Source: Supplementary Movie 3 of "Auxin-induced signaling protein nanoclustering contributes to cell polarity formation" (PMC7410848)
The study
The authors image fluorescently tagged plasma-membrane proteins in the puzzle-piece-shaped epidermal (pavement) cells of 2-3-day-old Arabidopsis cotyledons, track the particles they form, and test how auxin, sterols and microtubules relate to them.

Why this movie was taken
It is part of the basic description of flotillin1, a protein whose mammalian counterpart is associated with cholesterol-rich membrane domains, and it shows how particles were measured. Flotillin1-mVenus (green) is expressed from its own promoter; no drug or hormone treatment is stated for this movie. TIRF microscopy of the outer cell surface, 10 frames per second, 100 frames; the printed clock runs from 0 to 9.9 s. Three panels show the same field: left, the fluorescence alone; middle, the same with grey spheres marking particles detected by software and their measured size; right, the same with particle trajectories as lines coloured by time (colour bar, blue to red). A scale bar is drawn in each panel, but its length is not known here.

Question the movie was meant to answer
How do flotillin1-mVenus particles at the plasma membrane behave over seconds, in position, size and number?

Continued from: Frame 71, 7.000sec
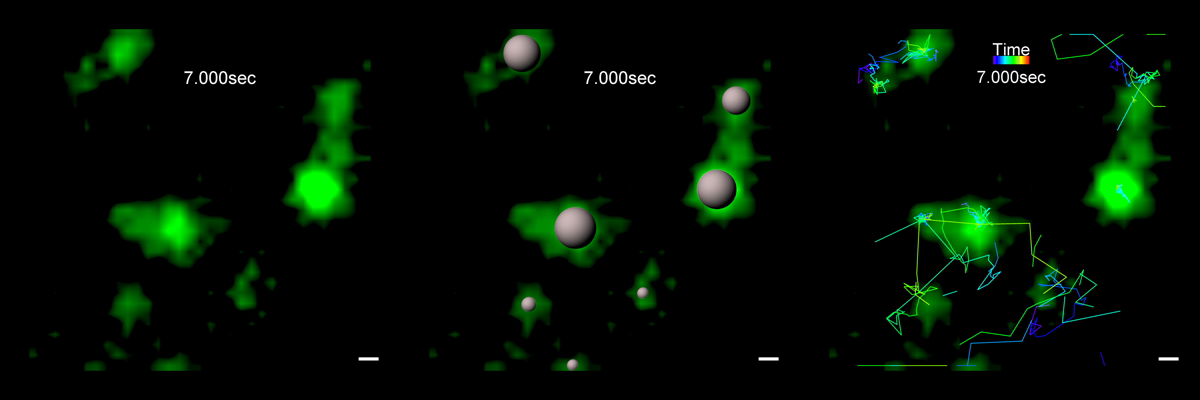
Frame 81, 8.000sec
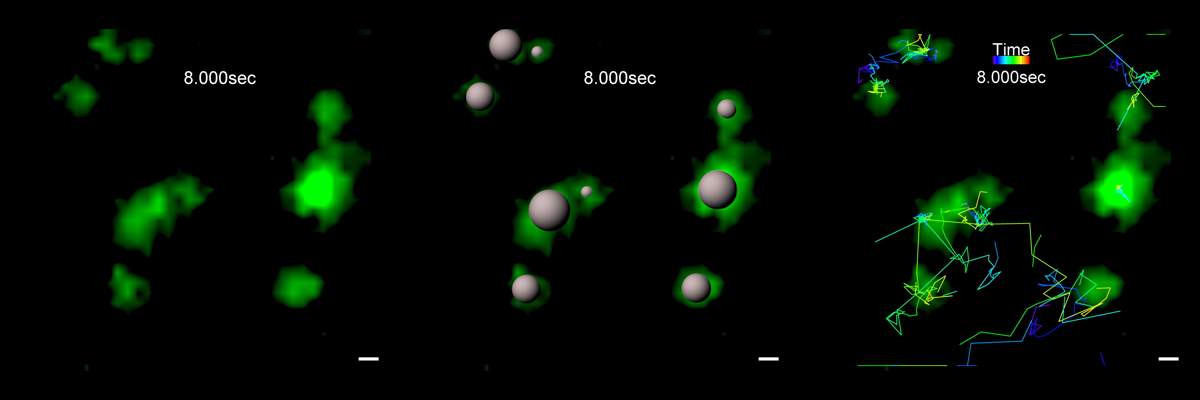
Flotillin1's central assembly loses its concentrated core and spreads, so the consolidation seen at 6.2 s was temporary. Its main peak brightens again at 7.2 s, then breaks into several weak peaks. By 8.0 s the assembly is an oblique band, detected as a large and a small particle, with most signal shifted toward the lower left. Loosely associated clusters rearranging would explain the change of shape better than one rigid scaffold. The loss of brightness is harder to interpret. The edge assembly stays anchored but its brightest area is less than two-thirds of that at 2 s, and signal has fallen in most parts of the field, so bleaching or a slow focus change probably contributes.

The lower-left cluster again touches this group at 7.2–7.3 s, falls below detection at 7.5 s and reappears separately at 7.6 s: another contact without lasting fusion. The particle below the edge assembly moves about three scale-bar lengths, mostly by 7.5 s, then wanders locally and becomes compact and brighter, perhaps after recapture.

The upper-left pair separates clearly, further weakening its suggested fusion. The upper-right cluster's link to the edge assembly breaks at 7.7 s and returns, so the two remain distinct.

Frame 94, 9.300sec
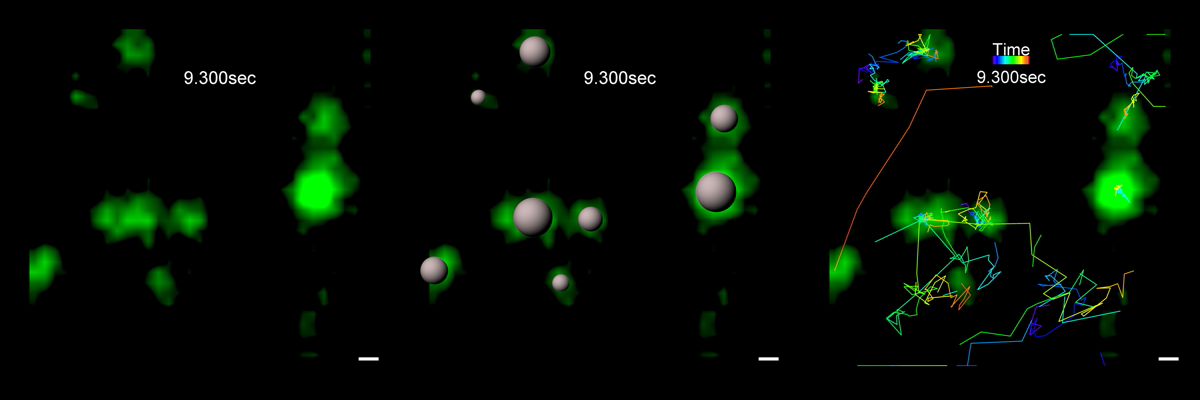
A flotillin1 particle makes the fastest and straightest journey yet, crossing much of the field while the membrane clusters it passes stay behind. It appears at 8.7 s between the upper-left pair and the upper-right cluster and hardly moves until 8.8 s. It brightens the upper-left pair at 8.9 s, abuts the central group at 9.1 s and reaches the far field edge by 9.3 s, about thirteen scale-bar lengths (3.2 µm) in half a second with no reversal. Signal is visible along the route, here and in the companion movie of the same patch, so swapped identities are less likely than for earlier long tracks. By this clock it travels about 6–7 µm/s, and the companion clock would halve that. Either exceeds the velocity peaks near 0.3 and 1.2 µm/s reported for flotillin1 in Arabidopsis [PMC9127874]. A vesicle or endosome carried just beneath the membrane, perhaps by actin–myosin or streaming cytoplasm, fits better than diffusion within it, but neither is labelled. The central group is about as bright afterwards, so no transfer is shown.

The central group realigns from oblique to roughly in line, and a narrow dim gap now divides its two members.

The particle below the anchored edge assembly moves up against it by 8.6 s and is gone by 8.9 s. It may have joined the assembly or left the TIRF layer; the assembly's brightness does not decide.

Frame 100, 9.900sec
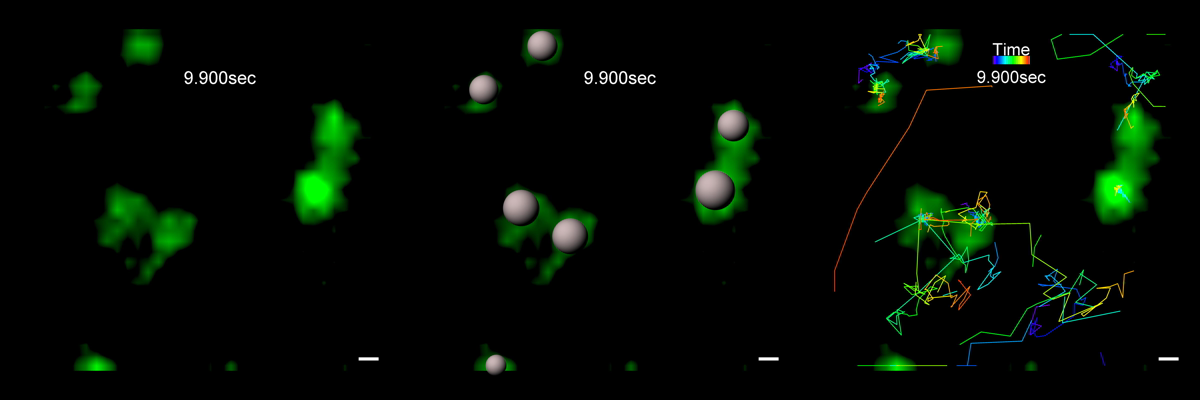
Flotillin1's central clusters reconnect without fusing. The dim gap closes at 9.4 s as the lower cluster extends into contact, and one dominant particle is detected at 9.4–9.5 s. From 9.6 s two central peaks return, and the lower cluster thins into an intermittent strand that leads to the right member by 9.9 s. This repeats the earlier pattern of loose contact and separation, though blurred overlap cannot be distinguished from exchange of protein.

The fast traveller is cut off by the field edge at 9.4 s and gone by 9.5 s. The companion movie, which includes the membrane beyond this edge, shows it continuing outward, so it left the field rather than stopping or fading here. A cluster at the lower edge brightens by 9.9 s, with no evidence that it is the same particle.

The edge assembly remains anchored, although its brightest area is now about a quarter of that at the start. Summed signal over the field has roughly halved, so bleaching or focus drift probably dims all clusters. Seven particles are detected, as at the start, yet clusters came and went throughout: similar number conceals turnover in detection, with local rearrangement around one stable assembly and occasional rapid travel.

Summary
Flotillin1 is known to oligomerise on the cytoplasmic face of the plasma membrane. Here it forms clusters of very different mobility within about 4 µm of a pavement cell's surface. An edge assembly, elongated at first and round by 2.5 s, stays in place for all 9.9 s, as if tethered, although no tether is visible. The central group keeps occupying nearly the same area while its peaks rearrange. Its core resolves into two by 2.4 s, the group chains with neighbours at 2.6 s, sheds a piece at 4.0–4.2 s, concentrates into one dominant cluster at 6.2 s, spreads by 8.0 s and returns to two members by 9.9 s. Most of its contacts come apart again, so lasting fusion was never shown. Smaller clusters wander, mostly along looping paths. A broad band sweeps in across the field edge at 3.5–3.7 s and has largely gone by 3.9 s. One particle crosses much of the field between 8.8 and 9.3 s and leaves it, probably a vesicle beneath the membrane. Signal falls in every region, by about half overall, so slow dimming probably includes bleaching or focus drift.

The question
The movie answers this partly. Position is clearest: the edge assembly's detected centre scatters by only about 30–40 nm, whereas the mobile lower cluster's mean squared displacement grows roughly linearly over 0–3 s, giving about 0.08 µm²/s by this clock. Other work on Arabidopsis flotillin1 likewise reports a slow population near 0.001–0.002 µm²/s and a fast one at 0.035–0.08 [PMC7084554, PMC9127874]. Detected number varies between six and eleven, averaging about eight, and is seven at both 0 and 9.9 s, but identities turn over between. Short appearances fit a reported surface dwell time near 1.1 s [PMC9127874], yet thresholding, focus and the field edge also end detections, so assembly and disassembly are not separated from these. Size is least secure: detected sizes swap abruptly when clusters overlap, and clusters about 0.5 µm across are near the diffraction limit. Identity swaps make several long tracks doubtful. The companion Supplementary Movie 2 shows the same events, with each frame here blending two of its frames, but its clock runs to 19.9 s, so all rates here carry a twofold uncertainty. One untreated field gives no population rates.

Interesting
Flotillin1 keeps returning to the same central sites (0, 2.6, 6.2, 9.9 s) although their brightness changes. These could be fixed docking sites with exchanging protein. I am moderately sure of the recurrence but not of exchange. Photobleaching one site would test exchange; plasmolysis, or imaging with wall and actin markers, would test the anchor.

Clusters touch and separate repeatedly (2.6–3.6, 7.2–7.6, 9.4–9.9 s). Something may prevent coalescence, or the clusters may only overlap optically. I am fairly sure of the contacts, but not that the membranes' domains meet. Super-resolution imaging and photoconversion of one cluster would show whether protein passes between them.

The fast traveller (8.8–9.3 s, about 3 µm) and the band that enters at 3.5–3.7 s suggest a mobile flotillin1 pool beneath the membrane. I am fairly sure that they move, but less sure that they are vesicles, from two events. Dual-colour imaging with endosomal and membrane-dye markers, with and without actin or myosin inhibition, would test this.

